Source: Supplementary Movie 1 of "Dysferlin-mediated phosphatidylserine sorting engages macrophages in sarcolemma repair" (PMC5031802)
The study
The authors use a laser to damage the plasma membrane (sarcolemma) of single muscle fibres in live, anaesthetised zebrafish embryos, 3 to 5 days old, and film how the cell responds to the damage.

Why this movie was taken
It belongs to a test of how lesion size affects the outcome, and shows a fibre given a small wound (the size sign in the caption is garbled; the text suggests 4 µm or less). The fibre carries two sensors made from injected plasmids: GCaMP5A (green, brighter when calcium rises) and AnxA2a-mO, annexin A2a tagged with mOrange (red, shows where this protein is). Both panels show the same fibre over bright field (grey): GCaMP5A left, AnxA2a-mO right. The black arrow marks the wound site. The wound is made with a two-photon laser at 860 nm; whether the 0 s frame is just before or just after it is not stated. The printed clock runs from 0 to 1200 s over 201 frames, about 6 s apart if evenly spaced. Scale bar 4 µm.

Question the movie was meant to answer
After a small membrane wound, do the calcium and annexin A2a signals and the fibre's appearance change, and if so where and when?

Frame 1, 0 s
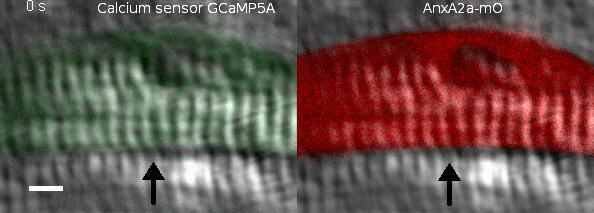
This is one living skeletal muscle fibre, a long cell packed with myofibrils whose sarcomeres produce regular cross-striations, roughly 2 µm apart here by the scale bar. Its sarcolemma separates cytosol with very low free calcium from extracellular fluid with about ten thousand times more. Muscle keeps its cytosol that way by pumping calcium out and into the sarcoplasmic reticulum, releasing it only briefly to contract. A hole would let calcium run in, which can activate repair but can also drive contraction and proteolysis. Annexin A2 is a cytosolic protein that, in other work, binds acidic phospholipids when calcium rises and gathers at injured membrane. The experiment asks whether a small breach triggers this pair of events, and how local and lasting they are.

For now the fibre looks at rest. GCaMP5A is dim, with no bright focus at the arrowed edge, and AnxA2a-mO is spread through the cytoplasm rather than concentrated at the sarcolemma. Both sensors are weaker in a patch near the opposite edge that lacks clear striations, probably a nucleus or other organelle-rich region. The striations are intact and the arrowed border is smooth, so this is either the unwounded cell or one whose response has not yet developed.

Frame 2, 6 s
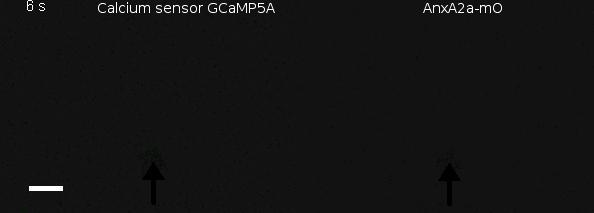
The sarcolemma is probably being wounded at this moment. The whole field, bright field included, has gone almost black, which fits the imaging light or detectors being turned down for the laser shot and does not mean the fibre lost its sensors. The only structured signal is a faint spot at the arrowed edge, roughly 2 µm across, clearest in the GCaMP5A channel, with just a slight disturbance at the same place in the AnxA2a-mO channel.

That spot should not be read as calcium entry. The 860 nm beam can itself excite GCaMP5A or produce emission from damaged material at its focus. Any calcium influx through a new hole would begin within milliseconds, but this frame cannot separate it from the laser's own light, nor show annexin or the sarcomeres.

The timing makes the 0 s frame most likely the unwounded fibre, a usable baseline for both sensors, so the response should be judged from the next normally exposed frame.

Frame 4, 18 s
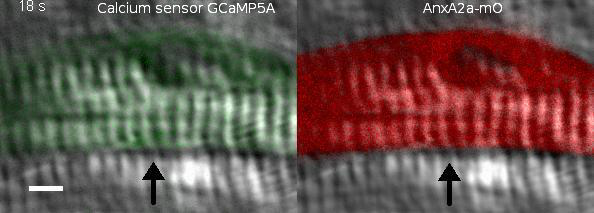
The fibre has come through the laser shot with its machinery intact, and calcium is probably rising just inside the wound. GCaMP5A shows a few faint, brighter patches in the myofibrils next to the arrowed edge, spanning about two or three sarcomeres. The signal there is about 40% above its 0 s level, while the rest of the fibre stays within a few per cent of baseline, so this is a local change and not noise. A small hole would admit calcium at one point, and the sarcoplasmic reticulum pumps and cytosolic buffers could keep it from spreading. Laser-altered sensor remains possible; persistence or growth would favour calcium entry. Because the recording was dark through 12 s, a brief early peak could have been missed.

AnxA2a-mO remains spread through the cytoplasm, with no visible concentration at the wound, so annexin has not detectably gathered there yet. The sarcomeres by the wound keep their striations and the border shows no obvious gap, arguing against strong local contraction or a large tear.

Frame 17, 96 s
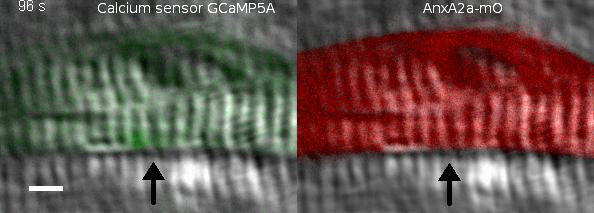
Calcium now appears to be held high in a small pocket under the wounded sarcolemma. The faint GCaMP5A patches had become one clear focus by 24 s, strongest at about 30-50 s; by 60-90 s it is about a third weaker, with a slight recovery by 96 s. It stays in place, about 2.5 µm or one to two sarcomeres wide, centred nearly 2 µm along the fibre from the arrow. Free sensor would diffuse away within seconds, so a fixed spot suggests calcium is still being supplied, probably through an incompletely sealed breach or from injured reticulum, and cleared before it spreads. Immobile, laser-damaged fluorescent material remains possible, though it would not easily fluctuate.

AnxA2a-mO still shows no focus there, so the local calcium signal has not been enough to gather detectable annexin.

The fibre's surface also responds. From about 24-30 s a thin refractile strip develops along the edge beside the wound, brightens to 96 s, and the dark border there moves outward by about 0.4 µm while the border farther along hardly moves. The membrane is probably lifting or swelling away from the outer myofibril beside the breach. The sarcomeres remain aligned, with no local contraction.

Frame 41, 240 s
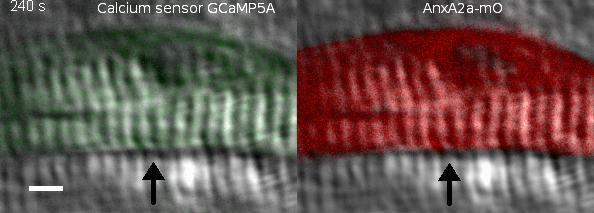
The wounded fibre first lets local calcium surge again and then abruptly brings it down, probably because the small breach has resealed. From about 120 s the GCaMP5A focus strengthens, to roughly twice its 60-90 s level by 150-170 s, and widens from about 2.5 to 4-5 µm along the sarcolemma, reaching past the arrow. Between about 174 and 186 s most of this signal disappears, and the remainder fades to near baseline by about 210-230 s. The rest of the fibre loses only about 15% of its GCaMP5A signal over the whole period, so bleaching or permanently damaged fluorescent material cannot explain the loss. Pumps can clear such a pocket within seconds once entry stops, so a fall within about 12 s suggests the main leak closed quickly, leaving a smaller one for a while.

The surface changes follow the calcium. The refractile strip extends under the arrow from about 130 s and the border bulges about 0.5 µm outward at 150-180 s; both are settling back by 240 s, though a faint strip remains.

As calcium collapses, annexin A2a begins to gather. AnxA2a-mO forms a faint patch where the calcium focus had been from about 204-216 s, growing to 240 s while the cytoplasmic signal stays flat. The sarcomeres remain aligned.

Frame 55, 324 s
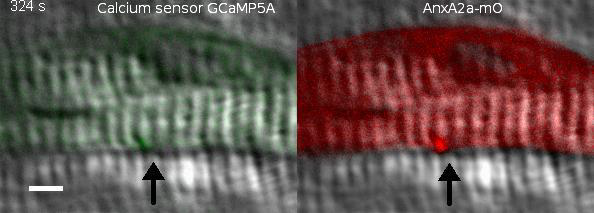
The fibre is now gathering annexin A2a at the wound, minutes after the main calcium signal peaked. AnxA2a-mO builds from a faint patch at 240-252 s to a distinct spot by 270 s, then brightens several-fold to 324 s while staying compact, about 1-2 µm across, on the inner face of the sarcolemma. The spot sits where the early calcium focus was, about 1 µm along the fibre from the arrow.

Annexin from the cytoplasm is probably being trapped on acidic lipids at the damaged membrane. The strong calcium focus earlier drew no visible annexin, so calcium alone seems insufficient; a newly assembled membrane or protein patch may be providing binding sites. In other laser wounds of zebrafish muscle, repair proteins and phosphatidylserine gather within seconds [PMC10831942], so recruitment in this small wound is slow.

A small GCaMP5A focus also returns at the same place, weakly by about 294 s and more clearly at 324 s. It could mean renewed or residual leak, which weakens the case for complete resealing, or sensor trapped in the patch, or some mOrange bleed-through. The nearby sarcomeres remain aligned, so the response stays local.

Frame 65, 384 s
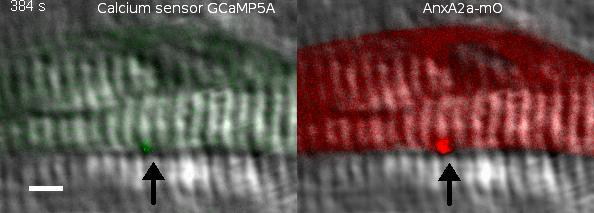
The fibre keeps adding annexin A2a to the same small patch, and the patch grows in one direction. The AnxA2a-mO spot brightens and fills out gradually to about 2 µm across. Its edge toward the arrow advances about 0.4 µm along the sarcolemma while its other edge stays where it was, and it does not spread into the myofibrils. Cytosolic protein can diffuse that far within seconds, so growth over a minute suggests that the supply of binding sites sets the pace, probably damaged or newly delivered membrane rich in acidic lipids being added on one side. The rest of the cytoplasm shows no obvious loss of annexin, as expected when so little is needed.

The GCaMP5A focus persists and strengthens a little too, flickering between a slanted streak and a rounder dot that overlaps the annexin patch. This close overlap fits sensor trapped in the patch or mOrange bleed-through, but a tiny residual calcium pocket would look the same. The neighbouring sarcomeres stay aligned, so any such calcium is not driving visible contraction.

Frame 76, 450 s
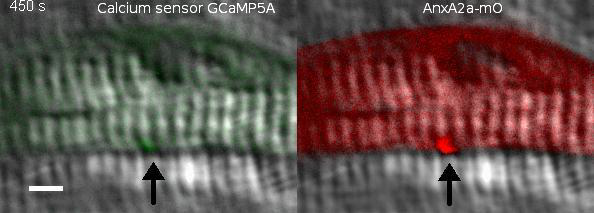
The fibre is adding annexin A2a more slowly, while the patch keeps creeping along the sarcolemma. AnxA2a-mO rises only slightly in total from about 390 to 450 s. The patch turns from roundish to wedge-shaped as its edge toward the arrow advances about another 0.4 µm; the opposite edge stays anchored near the original calcium focus, and the patch is now about 2.4 µm long. Since annexin remains plentiful in the surrounding cytoplasm, the binding sites already present are probably nearly filled, with new ones appearing mainly at the advancing edge. The spot is near the top of the display range, however, so denser packing within it could go unseen.

The GCaMP5A focus also persists within the patch, still alternating between a compact dot and a slanted smear. Trapped sensor, mOrange bleed-through and a small calcium pocket all remain possible. Any leak must be minor, because GCaMP5A does not brighten along the fibre and the adjacent sarcomeres keep their spacing without contracting.

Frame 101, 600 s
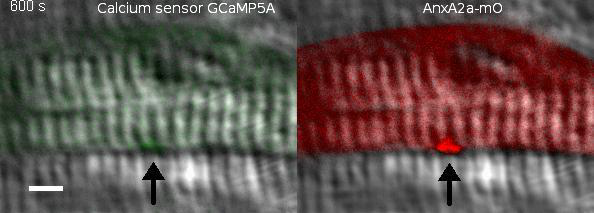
The fibre extends its annexin A2a patch along the wounded sarcolemma while the GCaMP5A signal beneath it weakens. The AnxA2a-mO patch lengthens from about 2.4 to 3.2 µm, almost entirely by advancing past the arrow, and its shape goes from a wedge to a flatter cap. The advance is steady, about 0.3-0.4 µm per minute, and the neighbouring striations do not move with it, so the material is travelling or being added along the membrane and the fibre is not drifting. Total AnxA2a-mO rises only slightly, so annexin-bound membrane is probably being spread or remodelled into a plug along the surface, with some new material joining at the leading side.

The GCaMP5A focus weakens unevenly from about 498 s and is a faint smear by 600 s, a loss of about a third to a half. A small leak that is closing would fit, as would sensor in the patch bleaching or seeing less calcium. The mismatch with AnxA2a-mO is only weak evidence against mOrange bleed-through, because the patch is near the top of the display range and a loss there could be hidden. The sarcomeres beside it remain aligned, with no local contraction.

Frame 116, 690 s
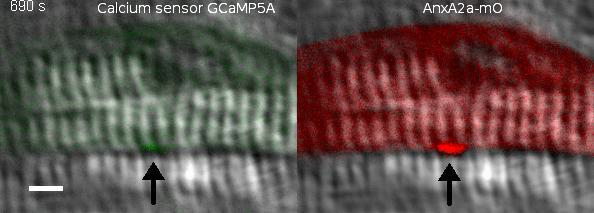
The fibre is holding its annexin A2a plug, still lengthening it past the arrow and flattening it against the sarcolemma. The AnxA2a-mO patch loses its inward peak and becomes a lens about 3.5 µm long and a little over 1 µm deep by 690 s. Its leading edge has advanced about another half micrometre, so the patch is now centred on the arrow although it began about 1 µm to one side. Total AnxA2a-mO rises only by about a tenth, so most of the change is rearrangement of material already in the plug, perhaps by membrane adhesion or tension, with a modest further supply. The organelle-rich region opposite also changes texture, so slow focus drift may account for part of the flattening.

The GCaMP5A focus stops fading: it flickers, and at 690 s is again a small, distinct streak within the annexin-covered zone. This weakens the case for a leak steadily closing. Sensor trapped in the plug, or a tiny calcium pocket, remains possible. Calcium does not visibly rise elsewhere, and nearby sarcomeres stay aligned without contracting.

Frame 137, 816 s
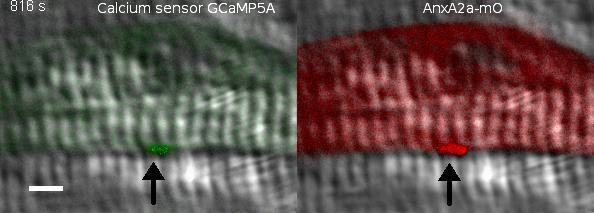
The repair site changes abruptly: GCaMP5A rises sharply at the plug just as the plug loses annexin A2a signal. The plug completes its advance at about 3.5-3.8 µm long by 720 s and stops. The GCaMP5A focus is faint to about 744 s, becomes grainy by 756 s, then climbs between 762 and 780 s to three or four times its earlier total and stays high to 816 s. It brightens mainly in the half of the plug beyond the arrow. A second, faint spot appears about 2.5 µm behind it along the sarcolemma at about 780-792 s and fades.

Over about 744-786 s AnxA2a-mO in the plug falls by roughly a third, while the cytoplasmic pool is unchanged. Bleed-through cannot give opposite changes, and the distant striations show no sudden shift that would indicate a focus jump. Renewed calcium at the plug's leading part is a good fit, and could itself release annexin: in cultured cells, calcium-activated calpains cut annexin A2 at the repair scab, which is then shed as vesicles [PMC11398502]. That is a guess here, as no shedding is visible. The plug tilting, or a loss of energy transfer from GCaMP5A to mOrange, could also contribute.

GCaMP5A does not spread into the cytoplasm, and nearby sarcomeres stay aligned, so any leak is tiny and well contained.

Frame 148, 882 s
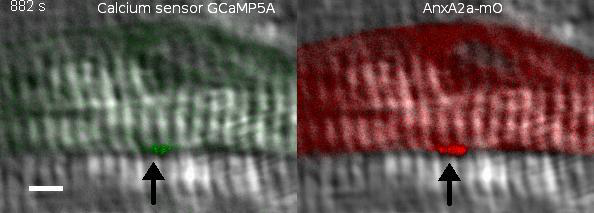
The wounded fibre is slowly losing annexin A2a from its plug after the sudden drop, while the raised GCaMP5A signal persists. AnxA2a-mO falls by about a further fifth from 816 to 882 s. The loss is mainly from the half that formed first, which thins; the half beyond the arrow keeps its depth. The plug stays about 3.5 µm long and in place, and the cytoplasmic signal does not change, so annexin is leaving the plug faster than it is replaced, or bound protein that does not exchange is bleaching.

The GCaMP5A patch lasts through 882 s, grainy and flickering and only slightly weaker. It covers about two-thirds of the plug, on the side beyond the arrow, with fainter flanks along the membrane. Sensor held within the plug would look like this, but so would a thin pocket of calcium kept up by a tiny leak. Bleed-through may add some signal, though it cannot explain why GCaMP5A is brighter now than when AnxA2a-mO was stronger.

The rest of the fibre keeps low GCaMP5A and aligned sarcomeres, so any residual calcium remains confined.

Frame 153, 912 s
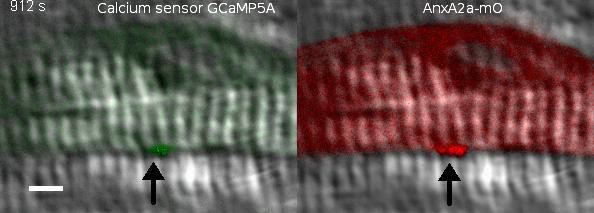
The fibre is now holding the wound nearly steady, with little visible change beyond flicker. The AnxA2a-mO plug keeps its total signal, length and position against the sarcolemma from 882 to 912 s, so the slow loss has paused: any annexin still arriving is roughly balanced by what leaves, or the bound protein is exchanging very little.

The GCaMP5A focus also persists within the plug, its grain and faint flanks varying without a clear trend. A leak this steady would need calcium entry and removal to stay closely matched, which is possible, but sensor held in the plug explains the constancy more simply. The movie cannot decide between them.

The myofibrils near the wound look slightly smoother in bright field while the two signals barely change, so this is probably optical and not a sarcomere response. The striations keep their spacing, with no sign that any residual calcium is driving contraction.

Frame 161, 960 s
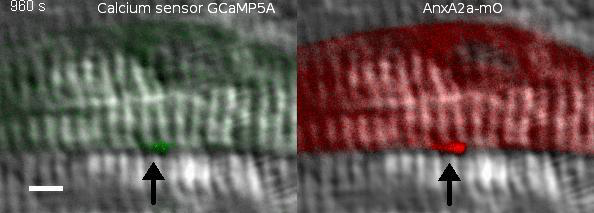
The fibre holds its repair site, though the annexin A2a plug is becoming clearly lopsided. The total AnxA2a-mO signal does not change, but the half that formed first thins to a tail that now reaches about 0.4 µm farther back along the sarcolemma, bringing the plug to about 4 µm, while the end beyond the arrow stays thick and bright. With the total constant, this is a slow redistribution of bound membrane and protein, or a slight focus drift, which the bright-field texture near 930 s also suggests, and not clear loss or new recruitment.

GCaMP5A stays bright over the thicker end and is faint or absent along the tail. This match with plug thickness fits sensor held in the plug, possibly with some mOrange bleed-through, but a small calcium pocket beneath that end would look the same.

Calcium does not visibly rise beyond the lesion, and the neighbouring sarcomeres keep their spacing, so the fibre shows no sign of delayed failure.

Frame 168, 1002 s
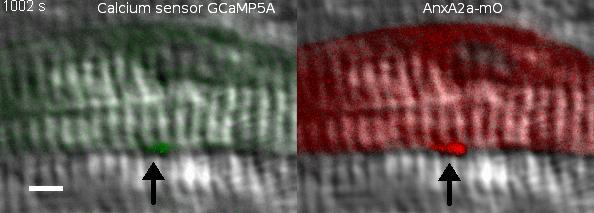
The fibre keeps its repair site unchanged from 960 to 1002 s. The AnxA2a-mO plug holds its length, with a thick end and a thin tail along the sarcolemma. Its outline only flickers, so the slow redistribution I suggested at 960 s has not continued. Annexin that stays put this long, with plentiful free protein around it, is probably bound to membrane that is itself no longer moving much, though this movie cannot show whether individual molecules still exchange.

GCaMP5A remains brightest over the thick end, with a faint extension toward the tail. It flickers without a trend, so neither closure of a leak nor a new calcium rise is evident, and trapped sensor and a tiny calcium pocket remain equally possible.

The striations away from the wound shift in contrast but keep their spacing, which suggests focus drift and not contraction. About 16 minutes after wounding, the sarcomeres next to the lesion still look intact, so any remaining calcium is contained.

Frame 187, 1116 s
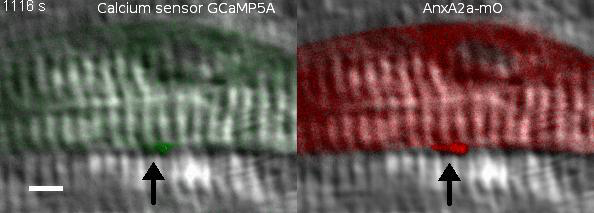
The fibre keeps its repair site at 1116 s, nearly 19 minutes after the probable wounding, but the annexin A2a plug is fading. AnxA2a-mO in the plug drops by about a third from 1002 to 1116 s, and its brightest part by about a quarter, while the cytoplasmic signal falls by only a few per cent. The plug keeps its length of about 4 µm, its thick end and its tail, and the stretch between them thins, so annexin is leaving, or being shed, or the bound protein is bleaching without being replaced from the cytoplasm. Slow focus drift, suggested by changing striation contrast, could add to it.

The GCaMP5A focus stays over the thick end and weakens only slightly, by about a tenth. The two signals are therefore not simply dimming together, and nothing here shows that a leak has closed.

Calcium does not visibly rise along the fibre, and the sarcomeres keep their alignment and spacing right up to the lesion, so the small wound has not led to delayed contraction or visible myofibril breakdown so far.

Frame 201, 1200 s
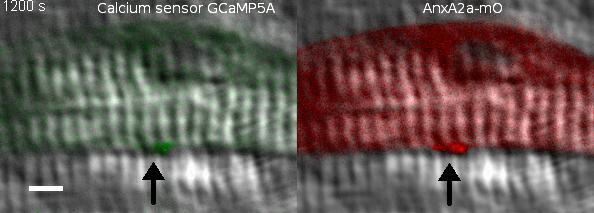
The fibre ends the recording structurally intact, with a dimmer annexin A2a plug still on the wounded sarcolemma 20 minutes after the probable injury. AnxA2a-mO declines only slightly further from 1116 to 1200 s; its outline flickers but does not recover. In total the plug now carries less than half of its 720 s signal, although the cytoplasm has lost only about a tenth since then. The GCaMP5A focus stays over the thick end, fading slowly, and the movie leaves open whether sensor is trapped in the plug or a tiny calcium pocket remains. In other work on zebrafish muscle, the membrane is rebuilt beneath the plug, which is pushed out and later eaten by macrophages [PMC10831942]; neither step can be seen here.

Over the whole movie, a local calcium signal came first and had collapsed by the time annexin began to build up. The plug then crept along the membrane, and near 770 s GCaMP5A rose again within it as annexin dropped. Neither signal spread along the fibre, and the sarcomeres kept their spacing beside the lesion. The small breach was thus contained, probably by resealing, although annexin's presence there does not show that it closed the hole.

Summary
A muscle fibre keeps cytosolic calcium very low, so a hole in its sarcolemma lets calcium in, which can trigger repair or drive contraction and proteolysis. This fibre was probably wounded at about 6-12 s, when the field went dark. GCaMP5A then rose locally at 18 s and formed a focus under the sarcolemma from 24 s, with a first maximum at 30-50 s and a second, wider surge at 120-175 s. Most of it vanished between 174 and 186 s, and it was near baseline by about 210-230 s. A leak that closed quickly, with pumps clearing the calcium, probably explains this.

Annexin A2a began to gather as calcium collapsed: faint from 204-216 s, a distinct spot by 270 s, and close to its full brightness by 390-450 s. The patch started at the old calcium focus and advanced one way along the sarcolemma at about 0.4 µm per minute until about 720 s, flattening into a plug about 3.5 µm long. A weaker GCaMP5A focus returned inside it from about 294 s and weakened by 600 s. At about 744-786 s GCaMP5A in the plug rose three- to four-fold while AnxA2a-mO fell by about a third. Annexin then declined, with pauses, to less than half its maximum by 1200 s. Neighbouring sarcomeres kept their spacing, near 2 µm, throughout.

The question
Largely answered for this fibre. Both signals change, and only at the wound. GCaMP5A rises first (18-180 s) and is near baseline at 240 s; AnxA2a-mO accumulates from about 204-216 s and, though dimmer, is still there at 1200 s. The fibre's appearance changes little: from about 24 s a thin refractile strip lines the wounded edge, which bulges about half a micrometre outward at 150-180 s and settles by about 270 s. There is no visible contraction or breakdown. The 0, 168, 240, 720, 816 and 1200 s frames show most of this. The dark frames to 12 s hide the earliest calcium response, the late GCaMP5A focus is ambiguous, and resealing is inferred. One fibre cannot show how lesion size matters, but in the study's larger-lesion movie AnxA2a-mO gathers by 6 s, GCaMP5A later rises along the fibre, and the striations are lost.

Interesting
1. Annexin A2a becomes visible only as the first calcium signal collapses, about 200 s after wounding. Calcium alone may be insufficient, with binding sites delivered or exposed later. I am confident of the order here, less of the cause: a small early pool could be hidden by cytoplasmic annexin, and the larger wound recruited it within seconds. Test: film annexin with an acidic-lipid sensor over a range of lesion sizes, and use calcium-binding mutants.

2. Near 770 s GCaMP5A jumps within the plug, mainly in its leading part, as annexin drops. Renewed calcium entry that releases annexin, for example through calpains, is possible; a tilt of the plug or loss of energy transfer between the two fluorophores could contribute. Both changes are clear, their cause is not. Test: remove external calcium, inhibit calpain, add a membrane-impermeant dye, and include single-label and calcium-insensitive GFP controls.

3. The plug advances in one direction for about seven minutes while the striations beside it stay put, then stops and later dims. Membrane may be flowing or being added along the surface. I am confident of the advance, less of the flattening, as focus may have drifted, and bleaching may explain part of the late dimming. Test: z-stacks for shape, photobleaching of part of the plug, and a membrane label.

